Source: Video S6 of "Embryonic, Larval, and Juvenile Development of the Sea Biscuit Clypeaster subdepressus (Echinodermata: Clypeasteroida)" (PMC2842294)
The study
The authors obtained gametes from adult sea biscuits collected in Brazil, raised the embryos at about 26 °C, and documented development from fertilization through the swimming pluteus larva and metamorphosis to the bottom-living juvenile.

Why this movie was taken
It is part of the description of the late larval period. It shows live, untreated, wild-type pluteus larvae with a well-developed rudiment, the future juvenile body, which forms inside the left side of the larva and bears podia (tube feet) and spines. The fully grown pluteus has eight arms supported by skeletal rods. Larvae of this stage were about 20 days old and were moved to Petri dishes of filtered sea water with a few sand grains. There is no fluorescent label; the frames are in colour on a dark background, single panel. The exact microscope and illumination for this clip, the frame interval, any speed-up and the scale are not stated, and no clock or scale bar is visible in the frames supplied.

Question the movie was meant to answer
How do larvae with a well-developed rudiment behave before metamorphosis, and what do their arms, rudiment and podia do?

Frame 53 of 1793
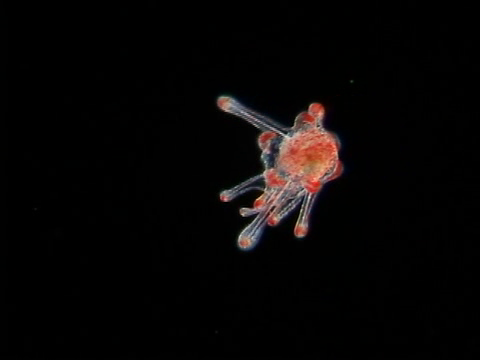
This animal is two bodies in one: a swimming pluteus larva, and the juvenile rudiment growing inside its left side. Calcite rods built by skeletogenic mesenchyme hold the larval arms out, and a ciliary band along their edges normally drives both swimming and capture of algae. The rudiment, formed from the left hydrocoel and the overlying vestibule epithelium, builds the podia and spines of the future sea biscuit. In other echinoids, a competent larva can push podia out through the vestibule opening to test the bottom before metamorphosing. The movie asks how arms, rudiment and podia behave in that interval.

At present the larval body plan is still intact. Several arms extend at full stretch, each with paired skeletal lines inside clear epithelium that still covers the tip, so arm resorption has not visibly begun. Pigment cells, which in echinoids usually carry echinochrome-type naphthoquinones, are concentrated at the arm tips and in rounded lobes around the body, probably ciliated lobes used in swimming. The rounded, opaque trunk probably holds both the rudiment and the gut, but their boundary cannot be resolved here. I cannot identify an extended podium, and one frame cannot show whether the larva is swimming or resting.

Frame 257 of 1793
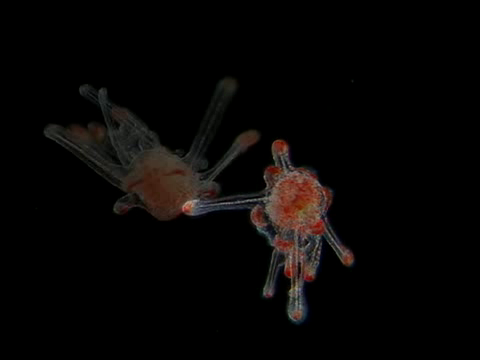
The larva is moving as a rigid body rather than reshaping itself, which begins to settle whether it was swimming or resting. It first travels less than one trunk diameter with little turning, then rotates about 35° while nearly holding its place. The long arm and the longest arm of the lower cluster keep roughly the same angle to each other throughout, as expected if calcite rods fix the arms and no muscle is swinging them. The short arm opposite that cluster seems to lengthen, probably because the body tilts and reduces its foreshortening, not because it grew.

Uneven beating of the ciliary band and lobes probably drives this slow glide and turn, but the cilia are not resolved and a water current could do the same. The arms show no resorption, and I still see no extended podium. The faint second larva is probably a cross-fade into another shot, so the apparent arm contact is not an encounter.

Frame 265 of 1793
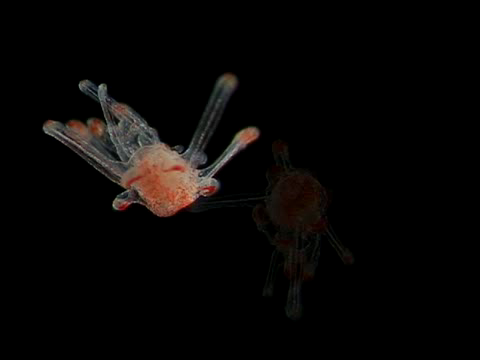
Neither larva visibly changes state here. As one fades and the other brightens, the arm that seemed to touch the second trunk simply vanishes, confirming that the two never met. The second view may show another larva or the same one at a different time, so its different posture says nothing about turning or arm movement.

This view shows the larval architecture more from the side. One group of arms projects together from one end of the trunk, two others splay out at a wide angle, and the opposite end is blunt. The arms remain long and rod-supported, so this larva too still has its swimming and feeding apparatus. Short pigmented bands cross the trunk, and pigmented lobes flank it; these are probably thickened ciliary bands that help propel a heavy late larva. The pale area inside the trunk could be rudiment or gut.

Beside the base of the long splayed arm the animal carries a clear, round-tipped knob, with a lower bump on the arm's other side. Both lack the pigment of the lobes, which makes them candidate podia, but this short view shows no independent movement. The larva barely drifts, keeping its arm angles.

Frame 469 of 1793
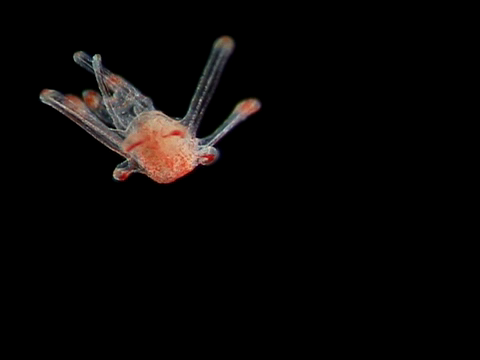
The juvenile inside this larva is probably already working its podia, and each on its own schedule. Two clear, round-tipped knobs flank the base of the long splayed arm. The one nearer the other splayed arm stays out through most of the shot. The one on the far side is only a low bump at first, sinks almost out of view, then rises to a full knob about midway while its neighbour simply holds. It shrinks again gradually, the longer-lasting knob withdraws soon after, and both are gone by the end. All this happens while the arm holds its angle to the trunk, which suggests tube feet reaching out through the vestibule opening on the far side of the trunk. In echinoids, fluid from the water-vascular system extends a podium and muscle in its wall withdraws it, which would allow such reversible movement. Slight body rolling could help hide them at the end, but rolling alone should not raise one and leave the other unchanged. No substrate contact is visible.

The larva meanwhile drifts about half a trunk diameter, roughly arms-first, slowing almost to a stop. Ciliary swimming or residual current could explain this. Its arms remain long and fixed in posture, so probable podial activity coexists with an intact larval body and is not itself metamorphosis.

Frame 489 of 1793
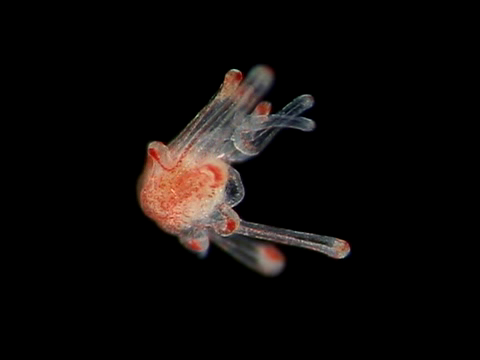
Neither larva visibly changes its behaviour here. One shot dissolves into another, so the apparent overlap is not contact and the new posture is not a turn. The incoming animal, which may or may not be the same individual, holds its position and arm angles while it appears, so this brief view shows no stroke, bend or resorption.

The new angle says more about the swimming machinery. A thin pigmented line leaves one lobe, dips across the trunk and continues along the edge of a long arm. This supports the lobes being extensions of the ciliary band, which would add propulsive surface for a body weighed down by its rudiment. The broad pigmented crescent on the trunk is probably another thickened band.

A clear, rounded bulge projects from the flank beside that crescent, between the arm groups. It could be an extended podium or a larval epithelial fold. It lacks lobe-like pigment, but without independent movement I cannot decide.

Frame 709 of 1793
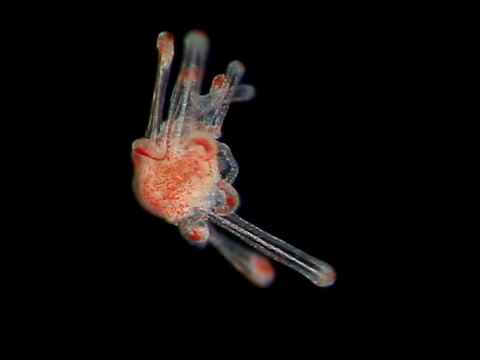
The larva is probably spreading its arms actively. The long upper arm and the lower pair swing apart, widening the angle between them from about 65° to 113°, quickly at first and then more slowly. The trunk turns only some 10 to 15°, and its pigmented lobes and crescent keep nearly the same spacing, while the two sides swing in opposite directions, so rigid rotation in the plane of view cannot account for this. A forward tilt probably adds to the effect, because the clear tissue at the arm bases, probably the oral hood, now overlaps the trunk. The arms stay straight and keep their apparent length, so movement must occur at their bases. Muscles linked to arm movement have been described in other echinoid plutei, though the set differs between species (PMC9664562); which muscle would act here is unknown. My early view of arms simply fixed by calcite is therefore too rigid: rods stiffen each arm, but its base may pivot.

Flaring might alter drag or the direction of ciliary thrust. The clear bulge on the flank travels with the trunk and neither extends nor withdraws, which weakens the case for a podium and favours a larval fold.

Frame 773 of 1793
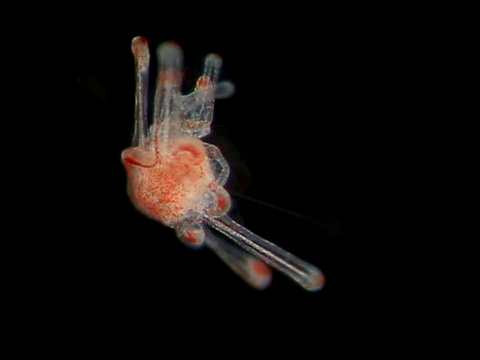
The larva holds its arms flared while continuing to open a little further. The angle between the long upper arm and the lower arm grows from about 113° to 120°, much more slowly than in the initial sweep. The trunk itself turns about 3 to 5°, so some of the arms' swing is whole-body rotation.

The probable oral hood now moves separately. After a slight initial dip, its short arms and clear tissue rise relative to the trunk, exposing a narrow pigmented band at their base, while the trunk's lobes and crescent keep their spacing. In another sea urchin, dilator muscles reach the short arms borne by the hood and are thought to widen the mouth and bend those arms (PMC9664562). Similar muscles probably lift this region, though an out-of-plane tilt could exaggerate the effect. The band is probably a stretch of ciliary band, and lifting the hood might change water flow around the mouth, but neither flow nor feeding is visible.

The angular flank bulge travels with the trunk without extending or withdrawing, further supporting a larval fold. I see no clear podium and no arm resorption: the larva is still working its larval equipment.

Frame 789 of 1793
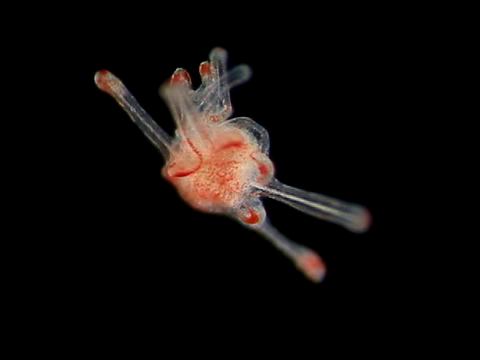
Neither view shows the larva changing its behaviour here: one shot dissolves into the next, so the shift in position and the wider stance are not a measured movement. The incoming larva is probably the same individual, because it carries the same lobes, trunk crescent, and pigmented line running from a lobe onto an arm base. While it comes into view it drifts only slightly and keeps its arms nearly still.

Its posture still extends the story. The long upper arm and the nearer lower arm now stand about 150° apart, compared with about 120° before, and the two lower arms diverge instead of lying almost parallel. The trunk landmarks are turned by less than the upper arm, so overall rotation alone does not explain the difference. Arms pivoting at their bases under larval muscle fits, but the missing time and a different tilt could also contribute.

The clear flank bulge sits in the same place between the crescent and its neighbouring lobe. That persistence favours a larval fold over a podium. All the long arms remain unresorbed.

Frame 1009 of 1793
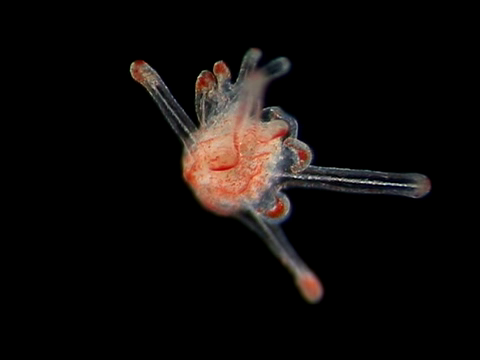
The larva is rolling slowly about its own axis, quickly at first and then gently. The lobe at the edge of the trunk moves toward the middle of the visible face, its pigmented line still running onto the arm nearest us, while the trunk crescent moves to the flank. Uneven thrust from the ciliary bands probably drives the roll, although a current could contribute.

This roll alone can change apparent arm angles: the opening between the two widest arms falls to about 130°, while the lower pair spreads further. Some of the extra spread I attributed to larval muscle in the last note was therefore probably tilt.

All eight larval arms can probably now be counted, four long and four short, with no resorption. The flank lobe now appears as a curved fold with a pigmented rim, supporting a looped ciliary band. The clear bulge beside it partly slips behind the crescent; it looks like another larval fold or lobe, and no podium is clearly extended.

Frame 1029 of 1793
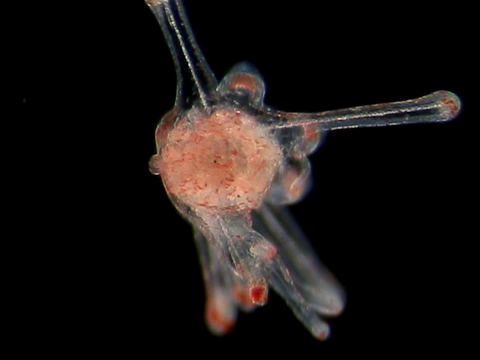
Neither larva changes its behaviour here: one shot replaces another, so the apparent overlap is not contact. The incoming animal, which may or may not be the same individual, keeps its trunk, arms and lobes nearly still as it appears. Its larger size cannot be read as growth, because magnification may differ.

The new aspect helps separate the larva's layers. A dense, rounded mass nearly fills the trunk, and along one flank a thin, clear larval epithelium stands slightly away from it. The mass could be rudiment, stomach or both. Short pigmented flecks scattered over it are probably pigment cells, and none of the broad crescent seen earlier is evident from this side.

A small, round-tipped knob projects from the flank opposite most of the lobes. Its size and blunt end make it a candidate podium, but it neither extends nor withdraws yet, so a larval fold remains possible. The long arms keep their rods and clear epithelium, with no visible resorption.

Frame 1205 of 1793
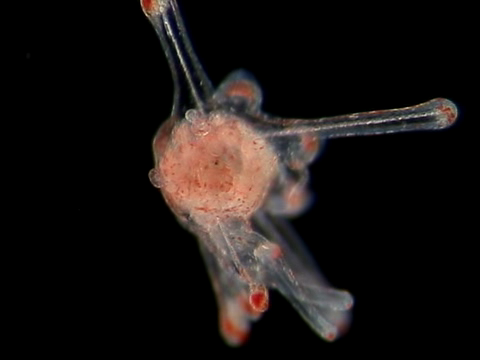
The juvenile is now working its tube feet while the larval body stays intact. The flank knob I left undecided behaves as a podium: over roughly the first 100 frames it pushes out stepwise, soon showing a narrower neck, to almost a fifth of the trunk's width. It then draws back somewhat faster until only a small bulge remains, while the flank and nearby arms hardly move. A larval fold would not do this. As in other echinoids, canal fluid probably extends it and muscle in its wall withdraws it; in another sea urchin, primary podia inside the rudiment already contain muscle strands around the water-vascular canal before metamorphosis (PMC9664562).

While the first podium is far out, one or two more clear, round-tipped knobs emerge at the base of the long upper arm. They stay out as the first retracts, so the podia probably act separately. Their positions around the dense mass suggest that much of it is rudiment.

The larva also tilts slightly midway, shifting the overlap of the lower arms. No arm shortens, and no podium touches a substrate, so this is probing without visible attachment or metamorphosis.

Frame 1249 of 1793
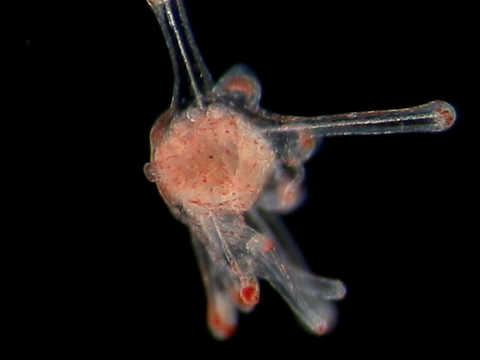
The juvenile is probably drawing in the tube feet at the base of the long upper arm, which remained out when the flank podium retracted. Two rounded knobs stand there at the start. The one overlying the dense mass fades from view first, and the one at its edge then shrinks gradually to a low bulge. Meanwhile the flank podium stays a short, blunt stub that barely changes, so this activity still looks local to individual podia rather than one retraction of the whole rudiment. Wall muscle shortening each podium and returning fluid to its canal would explain it, as in other echinoids. A slight body tilt could also tuck the knobs behind the edge of the mass, so withdrawal is likely but not certain.

The larva itself only drifts a little and turns a few degrees, with trunk, arms and lobes moving nearly together. That suggests weak ciliary thrust or a current, not flaring of the arms. All visible arms remain unresorbed.

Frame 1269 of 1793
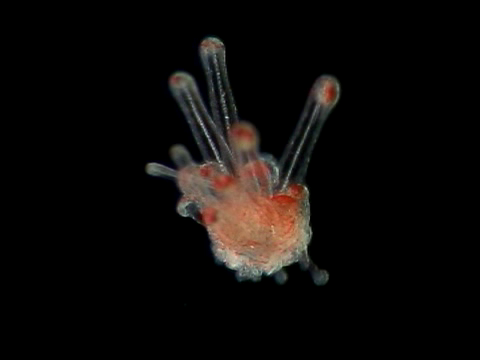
No behaviour can be read across this interval, because one shot dissolves into another and the overlap is not contact. The incoming larva, possibly a different individual, shows its juvenile much more openly. At the trunk end opposite the arms, two clear podia stand out. The longer has a thin stalk and a swollen tip, probably the developing sucker disc, while the shorter shows little but its rounded end. Their different extension again suggests that each tube foot is controlled separately, though neither clearly extends or withdraws as the view appears.

Around them the trunk margin is crowded with small, clear bumps. These are probably tips of juvenile spines and retracted podia at a widely open vestibule, though wrinkled larval epithelium could look similar. The arms still hold straight rods inside clear epithelium that covers their tips. They look shorter relative to the trunk than in the last larva, but tilt could explain that, so I do not read it as resorption.

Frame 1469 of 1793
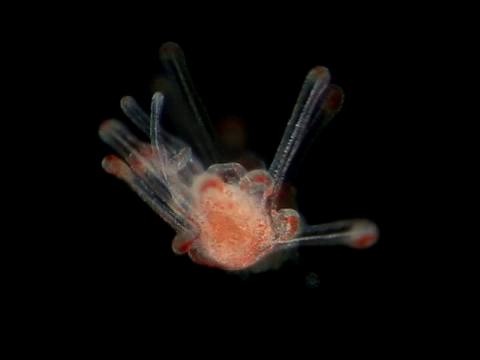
The juvenile works its tube feet separately while the larva spreads its arms on both sides. The longest podium stays out on its thin stalk, sweeps sideways by roughly 15° about midway, and is longest, by about a fifth, late in the shot. The shorter ones beside it come and go: one leans over, then straightens on its own stalk; a second joins it; and both shrink to low bumps while the long one holds. This supports reading some marginal bumps as retracted podia. Separate muscle control of each fluid-filled tube, perhaps with valves, would allow it. None visibly grips a substrate.

The opposite long arm first leans outward a few degrees beyond what the trunk turns. Then, as the short podia withdraw, the lone long arm swings outward by about 12° and the opposite one by about 4°, so the angle between them opens from about 35° to 51°. The trunk turns only 2 to 3° and neither arm changes apparent length, so larval muscle pivoting the rods is probable; the changing focus leaves room for some tilt. Larval and juvenile effectors are thus active together, but the overlap in time does not show that they are coordinated. In another sea urchin, podial creeping and ciliary swimming mixed with little or no coordination during metamorphosis (PMC6972954).

The final view is another dissolve, possibly to a different larva. Its arms remain long and widely spread, but no podium of its own is clear; the faint tip beside it belongs to the outgoing shot.

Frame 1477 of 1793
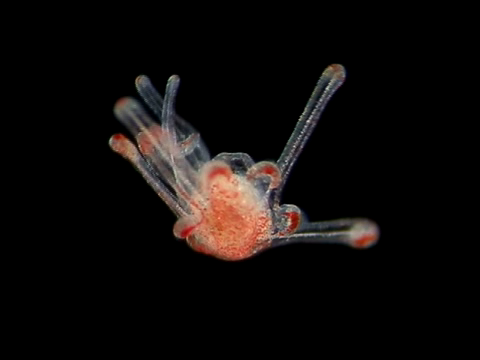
With the dissolve finished, this larva is turning gently as a nearly rigid body. Its two separated long arms, the opposite arm group and the line between its flanking lobes all swing the same way by about 5–8°, so whole-body rotation explains most of the change. Uneven ciliary thrust probably drives it, though a weak current could too, and nothing here requires larval muscle to flare the arms.

The juvenile shows no podial activity from this side. The clear, angular dome between two pigmented lobes keeps its outline and travels with the trunk, as a larval epithelial fold would, rather than extending or withdrawing like a podium. The neighbouring lobes are now clearly curved, with pigment along their bends, which fits the earlier idea of looped ciliary-band extensions. The long arms keep their paired rod lines and covered tips, with no visible resorption. The rudiment may be active on a hidden face, or its podia may simply be retracted.

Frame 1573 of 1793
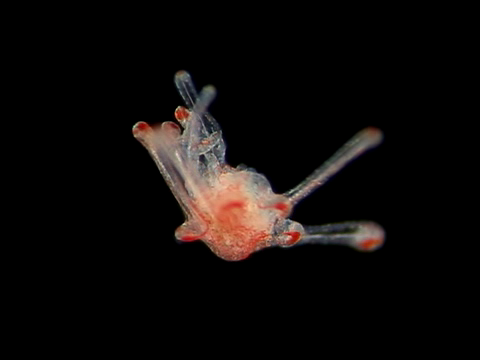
The larva is rolling and tilting, and this is probably bringing a margin of the juvenile rudiment into view. The trunk crescent slides from the upper edge toward the middle of the visible face, quickly at first and then slowly, while the opposite arms shift in overlap. The separated upper long arm swings about 25° toward its neighbour and looks shorter as it blurs out of focus, so foreshortening explains this better than resorption or larval muscle alone. Uneven ciliary thrust could drive the roll, as could a current.

The clear dome changes too. It first looks smoother and broader, then, late in the interval while the roll is slow, part of its edge flattens and several tiny rounded bumps appear there. These could be tips of podia or juvenile spines emerging at the vestibule opening, or larval epithelium wrinkling as it contracts. None extends on a stalk. My earlier reading of the dome as a simple larval fold is therefore too firm; it may be epithelium covering the rudiment.

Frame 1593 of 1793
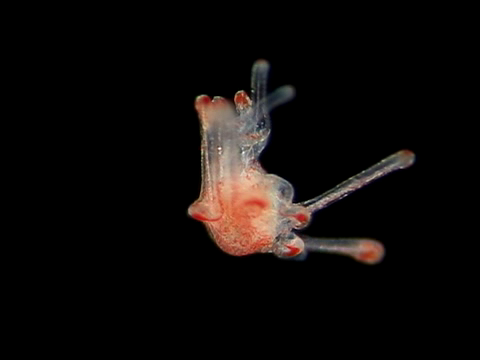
Neither larva visibly changes its behaviour here: one shot dissolves into another, so the doubled arms and the new posture are not a movement. The incoming animal is probably the same individual, because the lobes, trunk crescent and clear dome keep the same arrangement, and it stays nearly still as it appears.

The useful comparison is at the dome. Its edge was flattened and bore tiny bumps; it now bulges as a smooth, thin-walled, almost transparent swelling. If this is the same larva, the bumps were not permanent relief. Either podia or spine tips have sunk back beneath the vestibule epithelium, or a flexible larval epithelium wrinkles and refills. A different tilt could also hide them, and the transition itself was not recorded. No stalked podium is clear.

The opposite arm group stands closer to the two separated arms than before, but tilt and missing time prevent me from crediting larval muscle. The long arms keep rods and covered tips, without visible resorption.

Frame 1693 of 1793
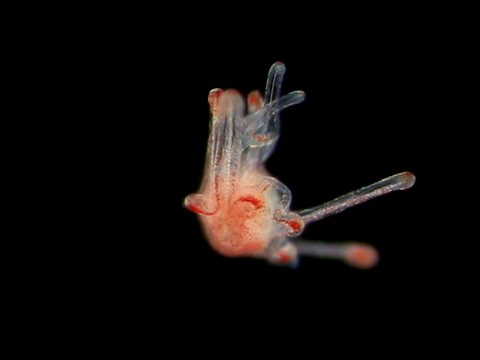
The juvenile is probably pushing out a podium. A small, clear, rounded knob swells up within a few frames about midway through the interval, where the dome meets the trunk, on the side toward the grouped arms. That edge was smooth before. The knob grows, then stays out for most of the remaining interval while the larva turns only a few degrees, so it is not a passing wrinkle. This makes a podium tip emerging from under the vestibule epithelium the likeliest reading, although bulging larval tissue could look the same and it develops no stalk. By the end it is no longer clear, but it blurs as the focal plane shifts, so I cannot call that withdrawal.

The larva turns slowly at first, then faster late in the interval. The line between its flanking lobes and the grouped arms both swing about 8 to 10°, the upper separated long arm follows less, and the lower one hardly turns. Trunk landmarks also draw closer together, so a roll accompanies the turn. Ciliary thrust or a current moving the whole body explains most of this without arm flaring. The trunk crescent now resolves into a ragged pigmented strip, consistent with pigment cells lining a ciliary band. The arms show no resorption.

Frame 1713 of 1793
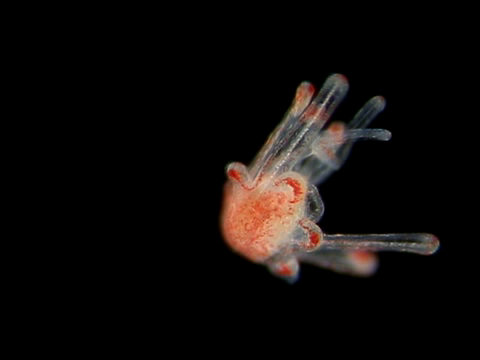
Neither view shows the larva changing its behaviour here: one shot dissolves into the next, so the doubled arms and new heading are not a turn. The incoming animal is probably the same individual, because the lobes, crescent and clear dome keep their order around the trunk, and it stays nearly still as it appears.

The new tilt corrects my reading of the crescent as simply a flat band on the trunk: its pigment arches inside a raised, clear-rimmed lobe, much like the neighbouring lobes. This fits a ciliary band drawn out into several lobes, which would add thrust for a heavy late larva, though cilia are not resolved.

The dome beside it is thin-walled, angular and apparently empty, with no podium or spine tip visible inside. That weakens my suggestion that it covers the rudiment and again favours a fluid-filled larval fold. The earlier small knob is not evident, but tilt could hide it. The arms remain long, with no visible resorption.

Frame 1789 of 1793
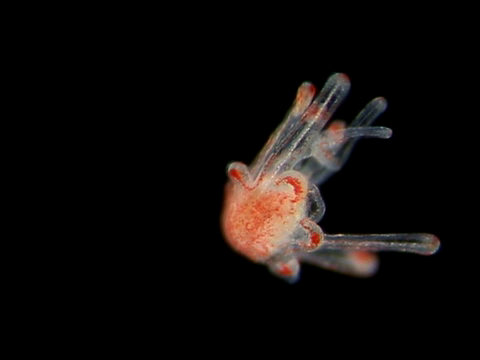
The larva almost holds still to the end, so this stretch shows a resting posture rather than a new behaviour. The trunk, lobes and long arms keep their places to within a few degrees, which means ciliary thrust and any current are nearly balanced or weak. Only soft parts shift. The two slender short arms near the probable oral hood tilt slightly toward each other, and the clear dome's edge becomes a little more indented on the side toward the grouped arms. Slight larval muscle tone or a small tilt could explain both. The dome's bending without any tip emerging supports a flexible, fluid-filled larval fold.

No podium is visible and no arm has shortened. Across the film, the juvenile's podia extend and withdraw while the larval arms stay intact and occasionally flare. That fits a late larva whose juvenile organs already work inside a still functional swimming body; settlement and metamorphosis are not shown.

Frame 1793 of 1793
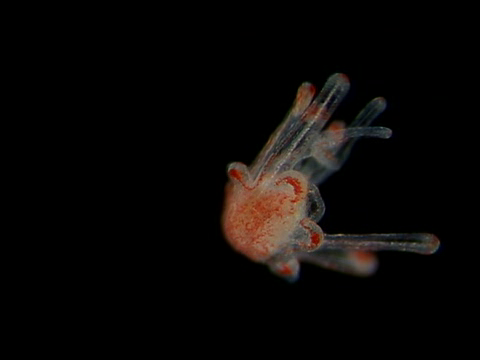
The larva does not visibly change in these last few frames: its trunk, lobes, clear dome and every visible arm keep their positions and outlines. The uniform dimming is the film fading out, so it does not mean that pigment cells are contracting or that tissue is losing colour. So short a hold cannot separate active station-keeping by the ciliary bands from simple rest in still water.

The larva therefore leaves the film with rod-supported arms, covered tips and looped, pigmented lobes intact, and with no podium showing from this side. That does not mean its juvenile is inactive, since the rudiment may face away or its podia may be withdrawn.

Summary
The late pluteus runs two bodies at once. Calcite rods stiffen the larval arms, and looped, pigmented lobes, probably extensions of the ciliary band, should help propel the heavy trunk. The larvae drift, turn and roll slowly, as in frames 53–257 and 789–1009, though currents could contribute. The arms are not simply fixed: they spread from about 65° to 113° in frames 489–709, and two long arms open from about 35° to 51° near the end of 1269–1469 while the trunk hardly turns. Larval muscles probably pivot the rods, with some tilt adding to the effect.

Meanwhile the juvenile works its podia. Clear knobs probably extend and withdraw out of step in frames 265–469. The best case comes in frames 1029–1205, when a flank podium extends on a neck and then retracts somewhat faster, while others emerge and stay out. In frames 1269–1469 a stalked podium stays out and sweeps sideways while its neighbours cycle. Hydraulic extension and muscular withdrawal, known from other echinoids, would explain this. Later views (1477–1793) show no stalked podium, only small bumps and one probable tip beside a clear dome (1573, 1593–1693). No arm visibly resorbs. Times are frame numbers because the interval is unknown, and cuts prevent continuous tracking.

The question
The movie answers partly. Podial activity is the clearest result: podia extend and retract separately while the larval body stays intact (1029–1205, 1269–1469). The arms usually hold their posture but can probably flare (489–709), and arms on both sides spread while podia work (1269–1469). Whole larvae drift, turn and roll slowly, but unresolved cilia and possible currents leave the driving force uncertain. The rudiment shows mainly through its podia; its boundary with the gut, any spine movement and the vestibule opening remain unclear. No substrate contact, attachment or metamorphosis is visible, so the movie cannot show whether podia test the bottom or what triggers settlement.

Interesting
First, podia cycle out of step without visible substrate contact (265–469, 1029–1205, 1269–1469). Juvenile motor control may be local and spontaneous before settlement. I am fairly sure of the asynchrony, but not of its cause. Calcium imaging of rudiment nerves and podial muscle, with and without sand, could test this.

Second, the arms flare about their bases (489–709), and arms on both sides spread as short podia withdraw (1269–1469). Larval and juvenile motor systems may therefore operate together, or merely at the same time: in another sea urchin, podial creeping and ciliary swimming mixed with little or no coordination during metamorphosis (PMC6972954). I am moderately sure of the flaring, because tilt contributes. Two-angle filming of tethered larvae, muscle staining and muscle relaxants would separate active pivoting from rotation, and many repeats would show whether the coincidence is real.

Third, pigment is concentrated in the arm tips and curved lobes (709, 1793). Pigment cells may protect exposed or ciliated epithelium, or simply lodge there. The pattern is clear; its function is a guess. Staining cilia alongside pigment-cell markers would test co-location, and comparing pigment-depleted larvae under light or microbial challenge would test protection.

